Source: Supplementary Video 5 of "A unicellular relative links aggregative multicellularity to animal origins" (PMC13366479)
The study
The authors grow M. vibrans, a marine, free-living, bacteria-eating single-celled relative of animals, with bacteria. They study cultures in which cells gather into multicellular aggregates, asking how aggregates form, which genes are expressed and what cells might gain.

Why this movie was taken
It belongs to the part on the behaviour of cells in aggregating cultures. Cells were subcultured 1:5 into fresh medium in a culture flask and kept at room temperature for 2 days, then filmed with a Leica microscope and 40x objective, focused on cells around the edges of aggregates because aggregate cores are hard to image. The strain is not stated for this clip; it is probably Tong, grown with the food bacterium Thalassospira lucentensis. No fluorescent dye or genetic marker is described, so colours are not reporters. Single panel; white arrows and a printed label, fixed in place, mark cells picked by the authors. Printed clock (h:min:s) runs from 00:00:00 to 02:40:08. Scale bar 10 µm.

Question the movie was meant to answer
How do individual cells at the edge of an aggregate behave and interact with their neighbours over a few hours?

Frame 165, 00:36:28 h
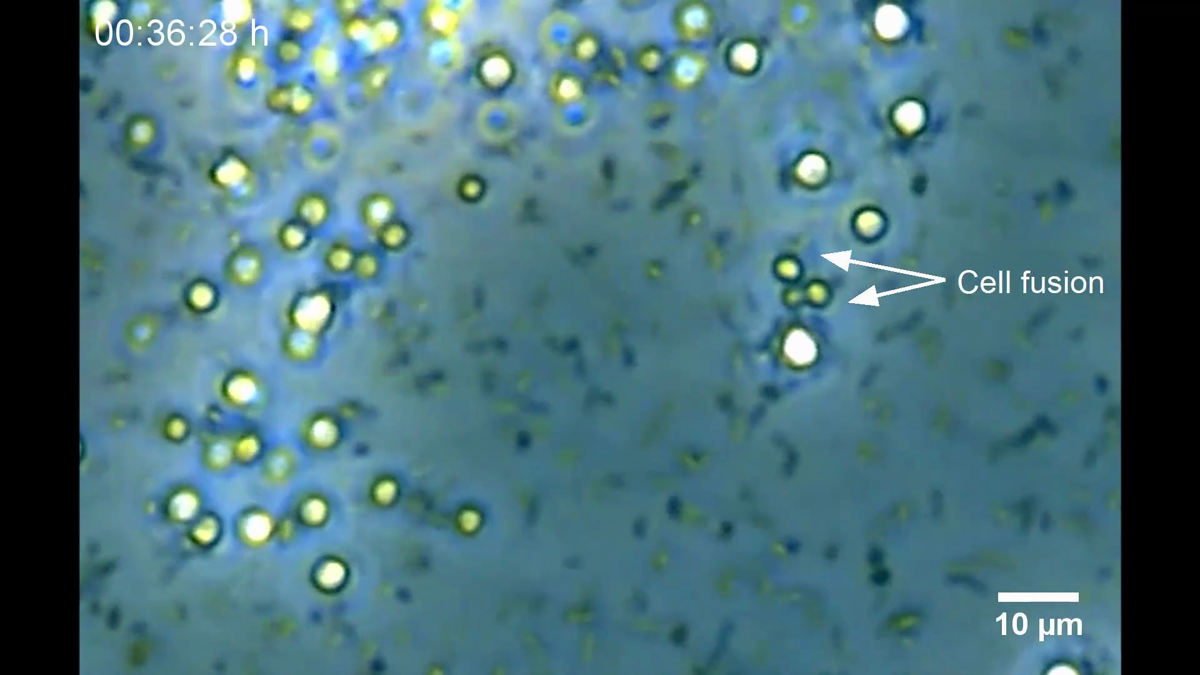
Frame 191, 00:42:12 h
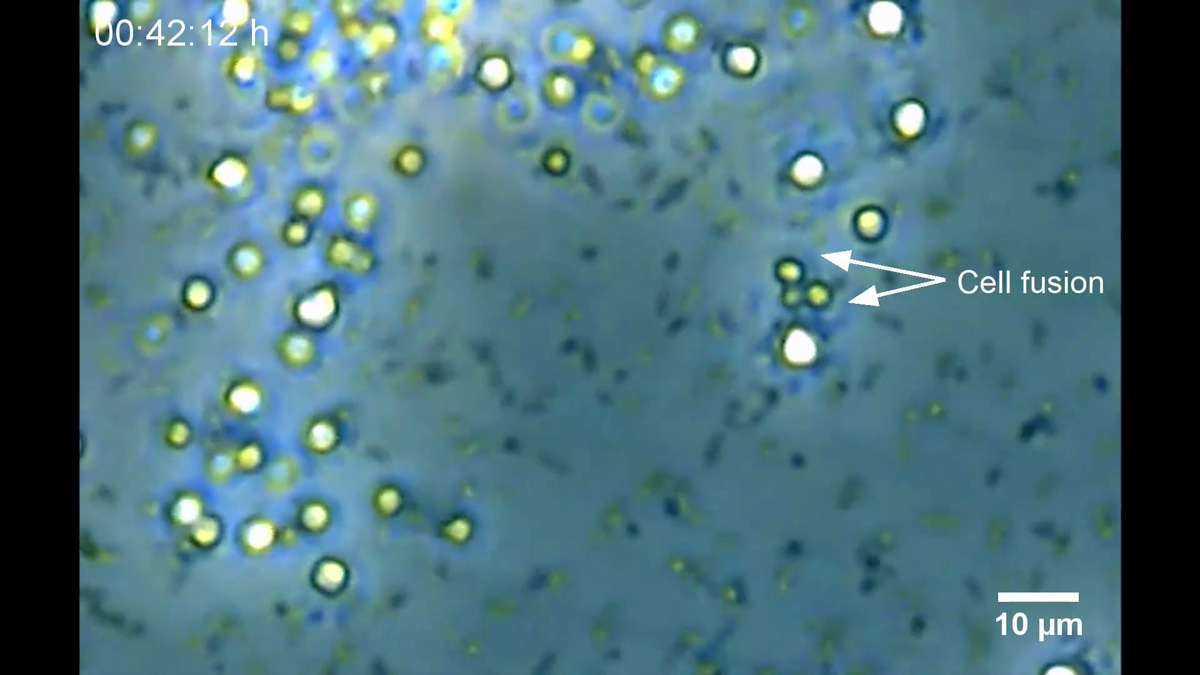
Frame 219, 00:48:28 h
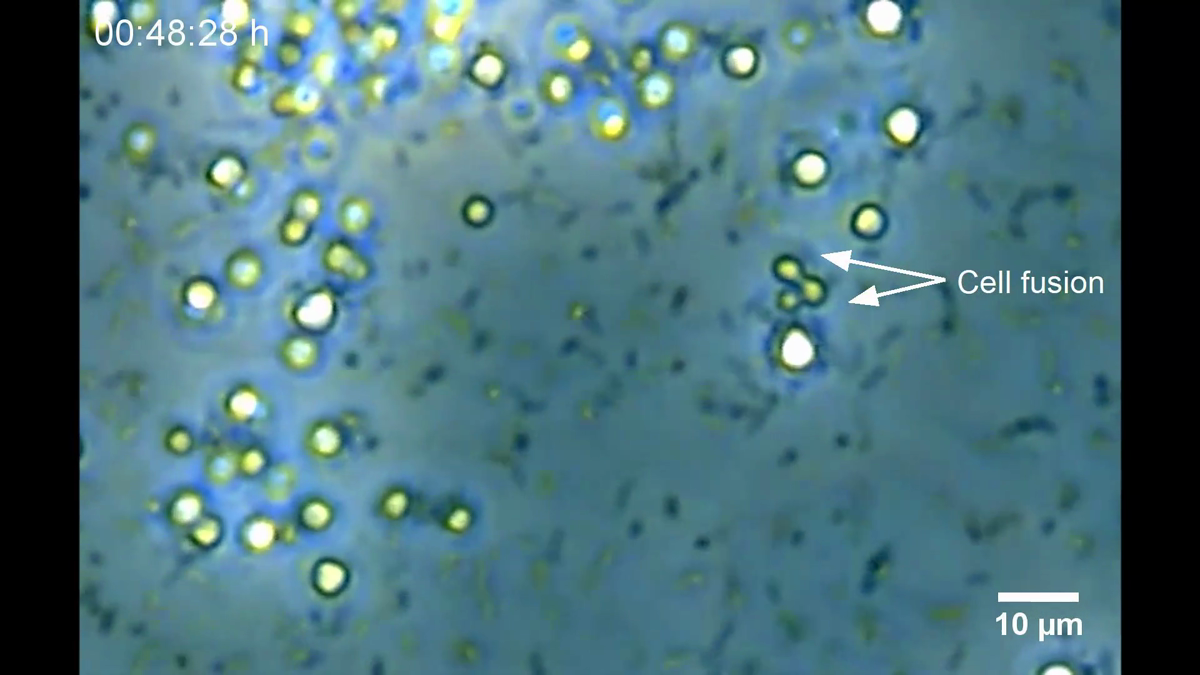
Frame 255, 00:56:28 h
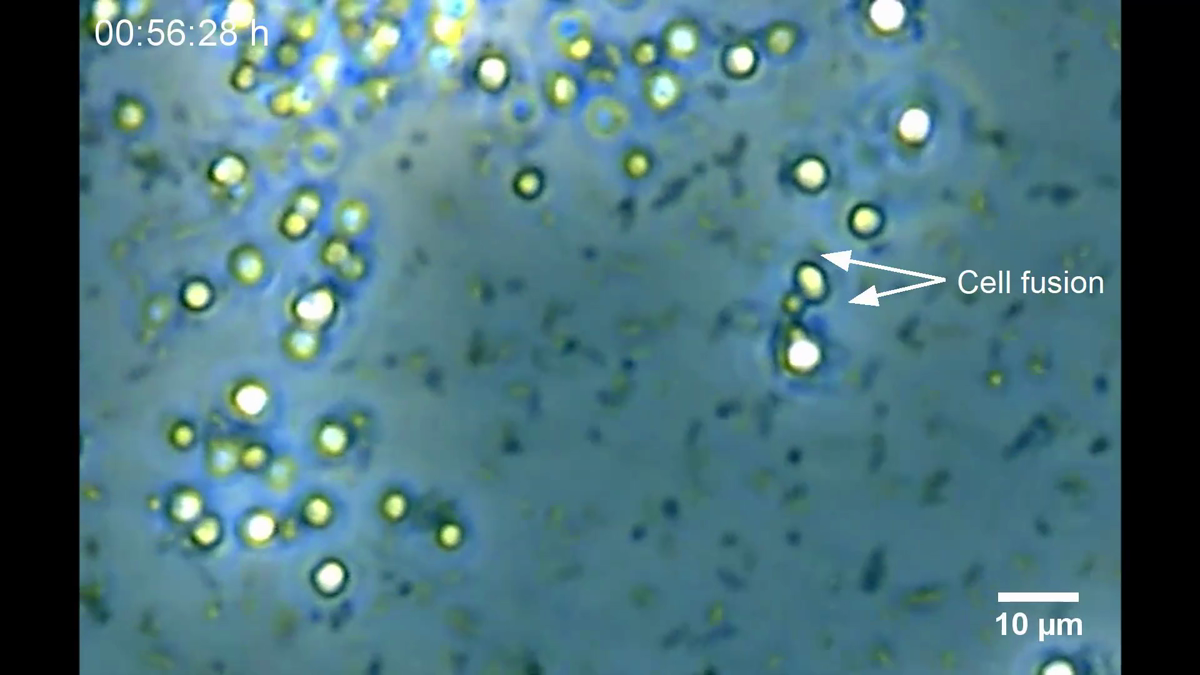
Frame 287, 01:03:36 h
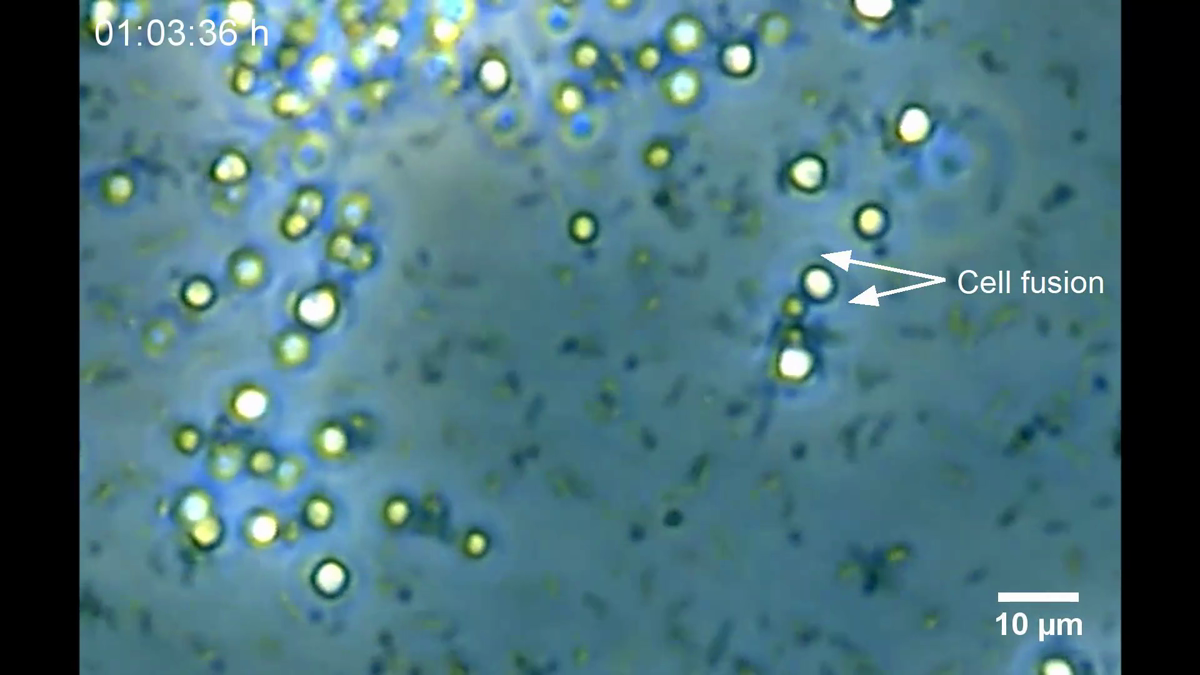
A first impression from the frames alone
Two separate cells merge through a widening neck and round into one lasting cell. Seen: two bodies that were apart at 00:42 share a narrow neck at 00:48, form an even rod by 00:50, an ovoid at 00:54-00:59 and a near-sphere by 01:03. The product stays single to 02:40. The diameters (about 3.3 um each, then about 4.3 um) roughly conserve volume. Inference: this is complete cell-cell fusion, since overlap in depth does not readily give a widening neck and engulfment should leave one outline inside another. The authors' label agrees. A sexual or parasexual role, somatic fusion, or rejoining of recent sisters all remain open.

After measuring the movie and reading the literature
Two small cells merge into one
In one filmed case, two separate, equal-sized cells of a microbial relative of animals drew together, opened a bridge and rounded into one larger cell that stayed single; this is real, but it is exactly the event the paper films, labels and reports as cell fusion.

What cannot be tested comes first: this clip has no dye, depth stack or DNA stain, so membrane continuity, nuclear fusion, kinship and mating are untested, and the case is one pair.

In that one pair, two neighbouring Ministeria cells become one body. At the start they are separate round bodies 3.2-3.3 um wide with centres 6.4 um apart. They creep together over three quarters of an hour, and the space between them stays darker than background until 46.5 min. Within about two minutes a bright bridge appears, and from 48.9 min there is one outline. A dumbbell becomes an even rod, an ovoid, then a near-sphere; aspect ratio decays with a time constant of 4.2 min and falls below 1.2 at 62 min. The product is about 4.3 um wide, 2.3 times one partner's volume; that is above the expected twofold, by a diameter difference finer than the optics resolve. It remains single, though for frames 361-485, where it touches the printed arrow, continuity rests on sampled frames seen by eye.

Complete fusion is the best reading (about 88%). One overlapping left-fringe pair gives a joined outline but comes apart again. Engulfment would also double the volume, so size does not decide; the symmetric neck and rod, without cup or inner outline while unsaturated, argue against it. Cytoplasmic mixing is inferred, and the finished cell is saturated.

Who the partners were is open. They are smaller than several of the few isolated neighbours measured. One probable, out-of-focus division at 129-142 min gives two small bodies. Separated sisters could therefore have rejoined, although the 3 um starting gap and lack of a visible bridge weigh against an unfinished division. The fused cell later moves about 34 um toward the aggregate, but unfused cells travel too.

The finding is not new. The source paper made this clip to catch fusion, reports one clear event among about 216 cells followed about 2.7 h, and uses it in Fig. 6g, whose legend I read but whose image was not available. Its two-dye test found about 10% double-stained cells in aggregating and under 2% in non-aggregating culture, with dye redistribution not excluded. The review file already debates fusion against phagocytosis. None of the four other movies opened could show such an event. Fusing amoebae expressing meiosis genes are known in Cochliopodium. What is left is kinetics of one event and a sister-cell caveat: minor. The observation and its main interpretation stand; the novelty does not.

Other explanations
The first three share the remaining 12%.
1. Engulfment (about 6%). For: doubled volume fits this equally; product interior saturated. Against: symmetric dumbbell > uniform rod > ovoid, with no cup or inner outline while unsaturated (frames 219-231). Decisive test (z-stack, membrane dye) not available.
2. Overlap in depth (about 3%). For: overlapping bodies in the left fringe do show a joined outline (frames 43-83). Against: that one control pair comes apart again by frames 103-145, whereas this pair narrows to a sphere and travels as one.
3. Other, such as an incompletely divided pair never truly separate (about 3%). For: a sub-resolution thread cannot be excluded, and no earlier footage exists. Against: outlines about 3 um apart at the start, no visible bridge for 46 min.
Separate question, WHO fused: recent sisters that had fully separated (about 15-20%, judgement). For: partners are 3.2-3.3 um, several isolated neighbours 4.0-4.8 um, product ordinary in size (only 2-6 cells per frame, and other small cells exist). One probable division at the aggregate edge (129-142 min, out of focus) gives two small bodies. Kinship untested.
Time-reversed division: rejected; the printed clock runs forward and the division-like event runs the normal way.

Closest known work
Nearest, opened: PMC13366479 (source paper): same cells, same movie, same conclusion. Left as new: only the kinetics, rough volume ratio and later path of this one pair, which are measurements of its own event.
Next, opened in passages: PMC7641356: Cochliopodium amoebae fuse in culture and express meiosis genes, with many parents and nuclear fusion described; different lineage, and it has nuclear evidence this clip lacks.
PMC2346548 (opened in passages): M. vibrans phylogeny; keyword hits for fusion concern genes, not cells.
Not opened, search abstracts only: PMC7374626 (Acanthamoeba delayed cytokinesis with cytosolic bridges), PMC7237790 (bacterial cues for mating in S. rosetta), PMC4910948 (HAP2 homologues in Dictyostelium), PMC3870316 (Capsaspora aggregation).

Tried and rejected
Splice, repeat and drift artefacts. Depth overlap, with one left-fringe pair as control (the a check crop cut off most of that pair). Neck-profile series: from frame 219 on it locked onto the third small cell except at frame 229, so those numbers are not used; frames 191-217 and 229 agree with the main track. Automatic track after frame 361 discarded (arrow contact, jump to neighbour) and redone from frame 485. Fused-diameter rows of a check from frame 455 on (4.05-4.08 um) belong to that neighbour, not the product. Other movies cannot resolve such events.

